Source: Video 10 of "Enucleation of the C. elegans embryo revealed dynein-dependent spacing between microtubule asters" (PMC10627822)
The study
The authors ask how centrosomes take up positions relative to each other in early C. elegans embryos, combining a genetic method for making embryos without chromosomes, RNAi, live imaging and numerical simulation.

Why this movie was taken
It compares two knockdowns in one-cell embryos that still have their nuclei (strain DE90). Left: dhc-1 (RNAi), depleting the cytoplasmic dynein heavy chain. Right: dhc-1;nmy-2 (RNAi), also depleting non-muscle myosin II. Three GFP markers share one grey channel: γ-tubulin (centrosomes), histone H2B (chromosomes) and a PH domain (cell membrane). Yellow arrows in the first 10 frames mark representative sister centrosomes. Each frame is a z-maximum projection (41 planes, 0.5 µm apart, spinning-disk confocal), taken every 10 s. Time 0 is the start of imaging; each panel has its own clock (h:min:s). In the last frame the left clock reads 20 min and the right 30 min. Scale bar 10 µm.

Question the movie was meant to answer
How do the sister centrosomes behave during the one-cell stage when dynein is depleted, and does also depleting myosin II make any difference?

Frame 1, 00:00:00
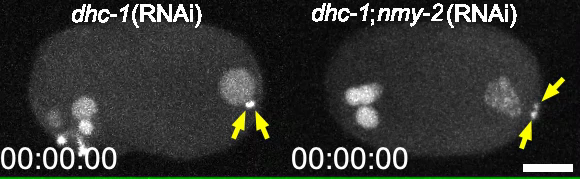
Each cell is a one-cell *C. elegans* embryo in which a maternal pronucleus and a sperm-derived pronucleus lie at opposite ends. The sperm supplies the centrioles; after they duplicate, the two sister centrosomes recruit γ-tubulin and nucleate microtubules. Normally, dynein on the nuclear envelope holds centrosomes to the male pronucleus, and dynein there and at the cortex helps pull the sisters apart. Dynein also brings the pronuclei together. Myosin II contracts the cortex and drives flows toward the anterior, which in other work also help separate centrosomes. The experiment asks what sister centrosomes do without most dynein, and whether remaining movement needs myosin.

Both embryos still have widely separated pronuclei. With dynein depleted, the sisters form a nearly merged γ-tubulin spot wedged between the round male pronucleus and the posterior cortex. In the double knockdown they are two distinct spots, about 2 µm apart, lying at the cortex and away from the lumpy male chromatin, so nuclear attachment looks weak. Several histone-positive bodies at each anterior end suggest faulty meiosis, probably including failed polar-body extrusion in the double knockdown. The dynein-depleted embryo's outline is slightly indented, consistent with myosin contractility; the other is smooth. The panels may start at different stages, so their initial spacing is not directly comparable.

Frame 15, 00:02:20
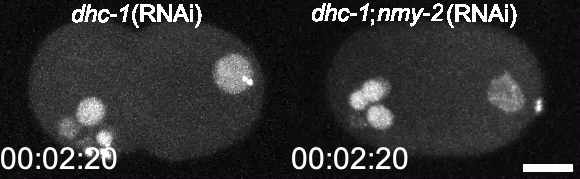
Myosin II is reshaping the *dhc-1* embryo. Its shallow indentation has become a pair of opposing mid-cell furrows, probably the pseudocleavage furrow, while the double knockdown stays smooth as expected without myosin.

In the *dhc-1* embryo the sister centrosomes resolve into two spots, but remain only about 1 µm apart, so cortical contractility has produced little separation so far. The pair shifts several micrometres sideways near the posterior pole. The male pronucleus moves the same way but less, so the centrosomes now overlap it in projection; cytoplasmic or cortical flow could carry both, with some nuclear rotation or sliding. This does not prove attachment.

In the double knockdown the sisters do the opposite, going from about 2 µm apart to a barely resolved, brighter pair still at the cortex and off the male chromatin. Without opposing pulls they may drift together, though tilting along the viewing axis would also shorten the projected distance. Their brightening may reflect overlap or γ-tubulin recruitment. The pronuclei in both embryos remain far apart, consistent with effective dynein loss.

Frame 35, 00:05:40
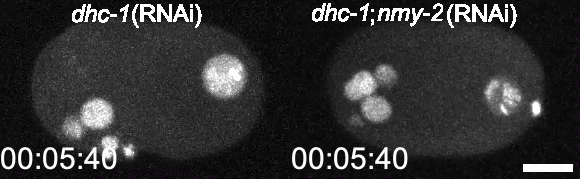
In the *dhc-1* embryo the furrows relax without dividing the cell, supporting the earlier reading of pseudocleavage: a transient myosin contraction that normally fades late in prophase. The male pronucleus enlarges and shifts about 2 µm from the posterior cortex, and the centrosomes travel with it, ending well inside its outline in projection. This makes some nuclear association likelier, perhaps through residual dynein or linker proteins. The sisters still have not separated: they remain a touching, two-lobed pair about 1.3 to 1.6 µm apart, so losing the furrows neither parts them nor lets them merge.

In the double knockdown the male chromatin condenses into distinct clumps, a sign of entry into mitosis, while the anterior nuclei remain comparatively smooth. Condensation is therefore unequal within one cytoplasm; nearby centrosomal kinases or abnormal nuclei could explain this, but neither is tested here. The centrosomes remain one compact spot at the posterior cortex, about 3 µm from the edge of the male nucleus and slowly brightening, so the cell cycle advances without separating or recapturing them.

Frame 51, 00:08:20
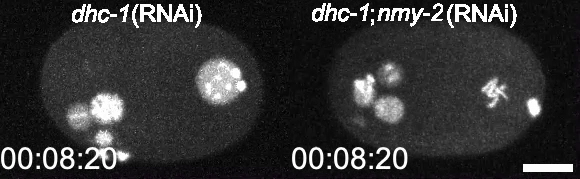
In the *dhc-1* embryo the sister centrosomes separate modestly, resolving into two bright γ-tubulin spots about 2.7 µm apart at the posterior edge of the male pronucleus, against about 1.3 µm before; most of the gap opens from about 06:30. The furrows have already relaxed, so residual dynein, late cortical flow or pushing between growing asters could contribute, and a turn of the nucleus could also reveal a tilted pair. The spots brighten, probably from mitotic recruitment of γ-tubulin, while histone foci show both pronuclei condensing inside still-round outlines.

The double knockdown is further into mitosis. Its male chromatin condenses into threads, then loses its round nuclear haze between about 07:30 and 07:50, probably envelope breakdown releasing soluble histone. One anterior nucleus follows, collapsing into an irregular mass; another stays smooth, so the nuclei remain out of step. The centrosomes stay one compact spot at the cortex, about 8 µm from the male chromosomes, so the sisters enter mitosis unseparated and far from the chromatin.

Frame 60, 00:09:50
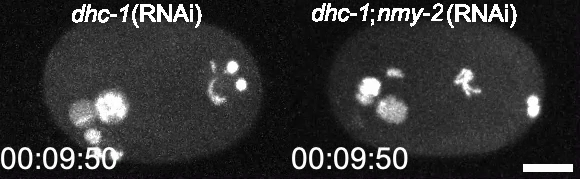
The *dhc-1* embryo now enters prometaphase at its posterior end. The male pronucleus loses its round histone haze between about 08:50 and 09:40, consistent with envelope breakdown, while the anterior nuclei stay round. In other work, centrosomal Aurora A promotes nearby envelope breakdown, which fits this order but is not tested here. The sister centrosomes move from about 3 to 4 µm apart, and the chromosomes form an arc on their anterior side. This suggests two closely spaced asters pushing chromosomes away, probably through microtubule growth or plus-end-directed chromokinesins, with little dynein pulling poleward.

In the double knockdown, the male chromosomes travel about 6 µm anteriorly, reaching roughly 14 µm from the centrosomes, and pass through a C shape open toward them. Astral pushing is again plausible; cytoplasmic flow could contribute. The centrosomes resolve into two touching spots about 2 µm apart, still at the cortex, so separation is slight. Another anterior nucleus collapses into a small chromatin bar; one stays round.

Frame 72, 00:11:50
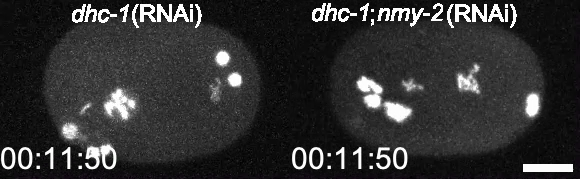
The anterior nuclei now enter mitosis, about two minutes behind the male chromatin. In the *dhc-1* embryo the faintest one loses its round histone haze by about 10:50, leaving a thin chromatin bar. The large one condenses into thick clumps and loses its outline between about 11:30 and 11:50, probably envelope breakdown, while a small neighbour stays round. This order fits a mitotic trigger acting earlier near the centrosomes, though nuclear size and content also differ.

The *dhc-1* sister centrosomes edge apart from about 4 to 5 µm and shift together about 2 µm sideways. The male chromosomes end up dimmer and beside the pair rather than between them, so no bipolar spindle is evident; poor capture or continued astral pushing could explain this.

In the double knockdown the last large smooth anterior nucleus collapses into dense chromatin. Its sister centrosomes stay touching at the posterior cortex, and the male chromosomes have stopped retreating, still about 14 µm away, perhaps beyond effective astral pushing.

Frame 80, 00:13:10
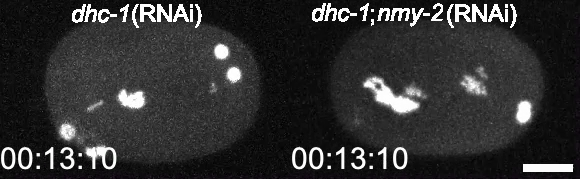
The maternal chromosomes in the *dhc-1* embryo gather without any nearby centrosome: between 11:50 and 13:10 their separate clumps draw into one dense mass and shift about 2 µm toward mid-cell. The sister centrosomes lie roughly 20 µm away, so microtubules nucleated around chromatin, chromokinesins or simple cohesion of condensed chromosomes are likelier causes than capture by asters. The sisters edge only from about 5 to just over 5 µm apart while shifting about 1 µm together. The male chromatin shrinks to a faint speck beside them, perhaps through dispersal or overlap with a centrosome.

In the double knockdown the sisters stay touching but move together about 2 µm, slightly away from the posterior cortex, while the male chromosomes drift about 1 µm back. Their gap falls to about 11 µm, so the retreat has partly reversed, probably through weaker astral pushing or cytoplasmic flow. The anterior chromatin masses join into one band. The fuzzier male chromatin may be starting to decondense, but mitotic exit is not yet clear. Neither embryo furrows.

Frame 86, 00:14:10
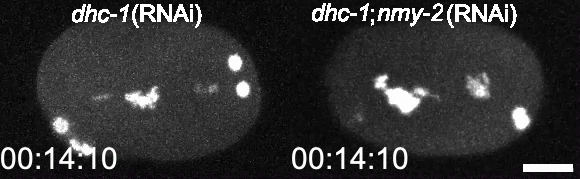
The *dhc-1* male chromatin comes apart: a fainter second patch emerges on its anterior side from about 13:40, leaving two patches roughly 3 µm apart by 14:10. The patches lie clear of the centrosomes, so the shrinking in the last note was not complete dispersal or simple overlap. This could be an anaphase-like parting without a bipolar spindle, continued astral pushing of loose chromosomes, or a tilted group turning into view. The maternal mass grows ragged and drawn out, so its chromosomes may also be loosening, and it moves about 2.5 µm toward the posterior.

The *dhc-1* sisters stay just over 5 µm apart while moving together about 3.5 µm toward the posterior pole and to one flank. The small chromatin bar and the probable polar bodies at the anterior end shift toward the other flank as the embryo lengthens by about 2 µm, so a turning of the contents together with reshaping probably accounts for much of this.

In the double knockdown, the sisters slide about 1.5 µm along the posterior side but remain touching. The male chromosomes stay about 11 µm away, and the anterior chromatin compacts further, extending a thin tail toward them. Neither embryo furrows.

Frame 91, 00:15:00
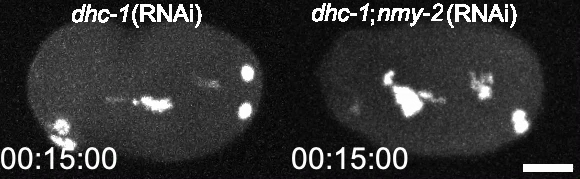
The *dhc-1* sister centrosomes now separate in earnest, from about 5.4 to 7.4 µm apart, with most of the gain in the last 30 s. A modest turn of the pair's long axis accompanies this, and a tilted pair rotating into view could add to it. The faster separation resembles the timing of anaphase, when cortical pulling normally peaks, so residual dynein is one candidate. Aster pushing or myosin-driven cortical movement are others. The embryo also lengthens by about 2 µm, and one side may be starting to indent at mid-cell; a cytokinetic furrow is possible but not established.

The two male chromatin patches rejoin as one faint streak, which weakens the earlier idea of anaphase-like parting and favours loose chromosomes being rearranged. The maternal mass compacts and shifts about 2 µm posteriorly.

In the double knockdown the sisters stay touching, under 2 µm apart, and the embryo does not furrow. The male chromosomes loosen into uneven clumps. This divergence is consistent with a myosin contribution, though the embryos may be at different stages.

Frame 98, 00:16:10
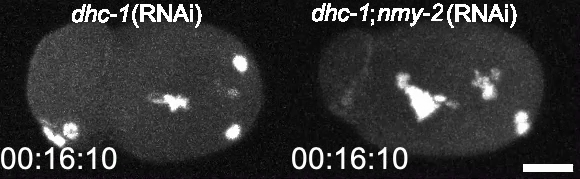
The *dhc-1* embryo is entering cytokinesis while its sister centrosomes separate steadily, from about 7.5 to 14 µm, with no pause. They move from the posterior pole along opposite flanks, close to the cortex, as a furrow deepens on one side, shows a thin PH-marked membrane by 15:50, and then indents on the other. This supports the tentative furrow in the last note. Myosin-driven cortical flow toward the furrow probably drags the asters apart, though residual dynein or mutual aster pushing could add. The furrow lies anterior to mid-cell, as expected where cortex is far from asters.

The maternal chromosomes shift about 3.5 µm posteriorly, and the faint male chromatin moves between the centrosomes, possibly carried by internal flow.

In the double knockdown the sisters remain touching, about 2 µm apart, which strengthens the case for myosin. However, a curved membrane appears across its anterior end beside a slight notch, so residual myosin may allow some furrowing; a polar-body-related membrane is another possibility.

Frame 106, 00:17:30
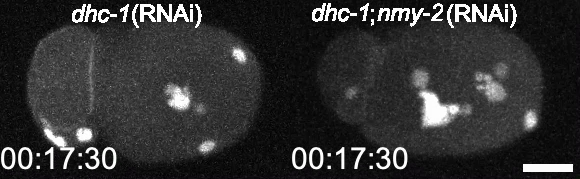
Both embryos are now leaving mitosis, but only the *dhc-1* sister centrosomes have separated widely. They move from about 14 to almost 20 µm apart, unequally: one slides roughly 6 µm along the flank toward the furrow, the other only about 2 µm. Cortical flow, probably stronger on that flank, fits better than mutual pushing, though unequal residual dynein could also contribute. Both spots dim and elongate along the cortex, consistent with pericentriolar material dispersing at mitotic exit. A PH-marked septum now extends across most or all of the cell, leaving both centrosomes and the main chromatin on its posterior side, so cytokinesis is not partitioning a bipolar spindle.

In the double knockdown, the sisters dim but remain a compact, poorly resolved pair at the posterior cortex. Chromatin in both embryos swells into softer, rounded bodies, some ring-like in the double knockdown, probably reforming separate small nuclei. This similar timing makes stage difference a weaker explanation for the contrast. The double knockdown's anterior membrane blurs while its lobe becomes better defined, so regression is not established.

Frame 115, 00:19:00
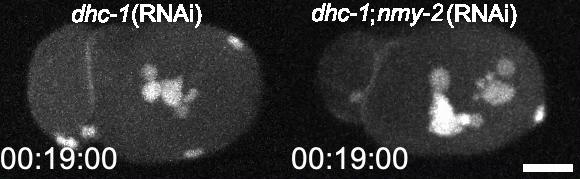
The *dhc-1* sister centrosomes keep moving apart during mitotic exit, from almost 20 to 24 µm. Unlike before, both now travel a similar distance, about 3 µm each, along opposite flanks toward the septum. Their γ-tubulin spots dim further and flatten against the cortex, consistent with dispersing pericentriolar material and with cortical flow still carrying them. Weakening asters make mutual pushing less likely, though residual cortical dynein could still pull.

The septum persists at nearly its earlier brightness, so this division membrane is holding. Behind it, the chromatin opens into several pale, rounded bodies, supporting separate small nuclei reforming around unsegregated chromosomes.

In the double knockdown, the sisters remain one compact, elongated spot at the posterior cortex. Chromatin there also swells and softens, so mitotic exit proceeds without separating them. Its nuclei shift posteriorly, by about 1 µm near the centrosomes and up to 3 to 4 µm farther forward. The curved anterior membrane sharpens again and spans the cell, so it has not regressed so far. Residual myosin or a polar-body-related membrane could explain that boundary.

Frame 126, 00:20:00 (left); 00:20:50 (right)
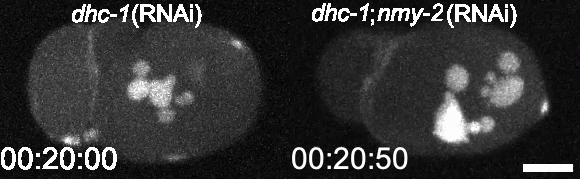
The *dhc-1* sister centrosomes are still separating as its record ends at 20:00, reaching about 26 µm apart from 24. Almost all of the gain comes from one, which slides about 3.5 µm along its flank toward the septum while the other barely moves, so the even movement of the last note did not last. Both γ-tubulin spots keep fading and flattening, so local cortical flow still fits better than pushing between weakening asters. The septum persists but starts to dim, and the chromatin behind it rounds into distinct small nuclei. A faint haze appearing posterior to them may be the male chromatin importing histone again.

In the double knockdown, followed to 20:50, the sisters dim but remain one compact spot, about 1 µm between fitted centres, that shifts 1.5 to 2 µm along the posterior cortex. The cortex becomes pointed there, so reshaping may carry them. The nuclei swell, smooth and drift about 2 µm posteriorly, consistent with interphase import and the same reshaping. The anterior membrane blurs again but persists, so regression remains unproven.

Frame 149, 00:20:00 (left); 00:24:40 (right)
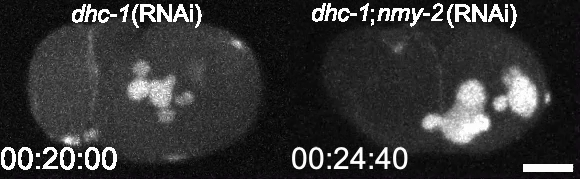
The double knockdown's anterior partition now gives way, so the failed division leaves the chromatin in largely shared cytoplasm. The membrane straightens and sharpens until about 22:40, then shortens from one flank and breaks up between about 23:10 and 23:50, leaving by 24:00 a small PH-marked remnant on one side as the notch between the lobes disappears. A furrow lacking enough myosin II to close is the likeliest explanation. A faint arc nearer mid-cell at 24:40 may be retracting membrane or a new weak ingression.

The nuclei grow, one round nucleus from about 5 to 6 µm across, and brighten, consistent with continuing histone import; the bright, cone-shaped mass opens into lobes. The posterior cluster closes to within about 2 to 3 µm of the centrosomes, probably through swelling and cell reshaping as the pointed cortex rounds, rather than capture. The sisters dim further but remain one compact spot at the posterior cortex, so they finish this cycle unseparated. The *dhc-1* record ended at 20:00.

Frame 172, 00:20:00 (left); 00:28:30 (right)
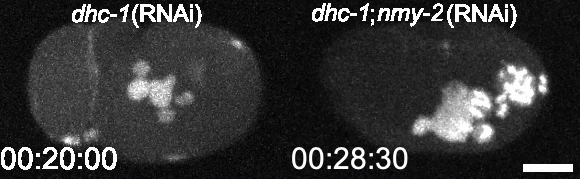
The undivided double-knockdown embryo is entering prophase of its next cycle, and its nuclei condense in an order that again favours those nearest the centrosomes. From about 26:00 the posterior cluster turns granular, and by 28:30 it holds thick chromatin clumps. The two nuclei next in line follow, forming bands and crescents within rounded histone haze. The large anterior nucleus stays smooth and dimmer despite sharing the cytoplasm. This fits local mitotic activation near centrosomes, though nuclear size and chromatin content differ too.

The fading γ-tubulin spot brightens and resolves into a short row of two or more spots along the posterior cortex, spanning about 3 µm. Mitotic γ-tubulin recruitment, and probably centriole duplication, would explain this, but four centrosomes cannot be counted. They remain clustered, moving sideways about 3 µm with the adjacent chromatin.

The faint arc straightens into a partition, hooked at the cortex at first and straight throughout by about 26:20, reaching from one flank to the chromatin, then withdraws to that flank between about 27:20 and 27:40. It forms between mitoses, while the nuclei are in interphase and early prophase, so a pseudocleavage-like ingression or leftover membrane from the failed furrow fits better than a new cytokinetic furrow. With little myosin, neither would be expected to last.

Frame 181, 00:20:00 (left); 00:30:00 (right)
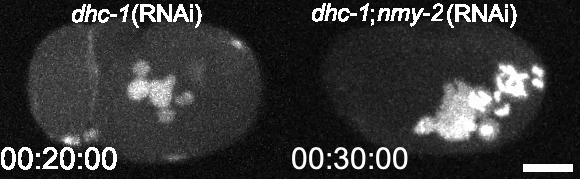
The double-knockdown embryo moves from prophase toward prometaphase while its centrosomes remain clustered. The small chromatin group beside the posterior cluster loses its haze by about 29:20, leaving two compact bodies. The cluster's own haze clears between about 29:40 and 30:00, leaving a sharp-edged, open chromosome mass, probably after envelope breakdown. The next nucleus draws its bands together, but a small neighbour still holds dense chromatin in a round haze and the large anterior nucleus stays smooth, extending the posterior-first order.

The γ-tubulin row settles into two main spots about 2 µm apart at the posterior cortex. The spots are elongated, and one briefly looks double near 29:00, so each could contain a duplicated pair, though four centrosomes still cannot be counted.

The last membrane remnant fades. Over its 30 min, the double knockdown never separates its sisters widely, whereas *dhc-1* sisters reached about 26 µm by 20:00. This supports a myosin-dependent process, probably cortical flow, as the main separator when dynein is scarce. It rests on one embryo each, and the double knockdown's centrosomes also sat off the male nucleus from the start.

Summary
In the one-cell embryo, dynein normally holds centrosomes to the male pronucleus, brings the pronuclei together and pulls sister centrosomes apart. Myosin II drives cortical flow and furrowing. With dynein depleted, the pronuclei stay far apart and no bipolar spindle is evident. In the *dhc-1* embryo, pseudocleavage furrows come and go (about 02:20–05:40), and the sisters, initially nearly merged and still about 1.3 µm apart at 05:40, reach about 4 µm as the male chromatin enters prometaphase (09:50). They hold near 5 µm from about 10:30 to 14:10, then move along opposite flanks as a furrow forms: about 7.5 µm at 15:00, 14 at 16:10, 20 at 17:30 and 26 at 20:00. In the double knockdown, the male chromosomes retreat to about 14 µm from the centrosomes (09:50), and the sisters stay within about 2 µm through mitotic exit (17:30–19:00). An anterior partition forms and regresses by 24:00. The nuclei reform, and by 30:00 the undivided cell re-enters mitosis with its centrosomes still clustered posteriorly.

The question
With dynein depleted, sister centrosomes stay close through most of mitosis, then separate widely around cytokinesis and mitotic exit. Also depleting myosin II makes a large difference: the sisters never separate widely. The movie shows this contrast clearly: compare 09:50 (4 versus 2 µm), 15:00 (7.5 versus 2 µm), 19:00 (24 µm versus one compact spot) and the final frame. It answers the mechanism only partly. Late movement along the cortex toward the septum fits myosin-driven flow, and in other work asters lying close to the posterior cortex go with stronger anterior-directed cortical flow (PMC9799973). But flow is not tracked here, and residual dynein or aster pushing remain possible. The panels also differ in that only the *dhc-1* centrosomes travel with the male nucleus early on. The same study's *dhc-1* embryo without chromosomes (Video 7) also spreads its centrosomes, so a nucleus is probably not essential. There is one embryo per condition, knockdown is not measured, and neither a control nor *nmy-2* alone is shown.

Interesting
1. Chromatin nearest the centrosomes enters mitosis first, in both embryos and again in the double knockdown's second cycle (26:00–30:00). Centrosomal Aurora A may trigger mitosis locally. The order is fairly certain, the cause is not. Test: deplete AIR-1 or SPD-5, or compare nuclei of matched size.

2. Male chromosomes retreat from the centrosome pair, forming arcs open toward it, and move about 6 µm in the double knockdown (08:20–09:50). Astral pushing is plausible, moderately likely. Test: image tubulin, depolymerise microtubules acutely or deplete the chromokinesin KLP-19.

3. A partition forms far anteriorly in both embryos, persisting in *dhc-1* to the end of its record but regressing in the double knockdown (about 15:40–24:00), where a second membrane nearer mid-cell, formed between mitoses, also withdraws (24:40–27:40). Posteriorly placed asters are known to shift contractility forward and induce an ectopic anterior furrow (PMC9799973), and Video 7 shows a similar far-anterior partition in a *dhc-1* embryo without chromosomes, so a furrow is likelier than a polar-body-related membrane. Too little myosin may remain to complete it in the double knockdown. I am confident of the regression, moderately confident of the furrow. Test: image anillin, RhoA activity and residual NMY-2, or move the asters.

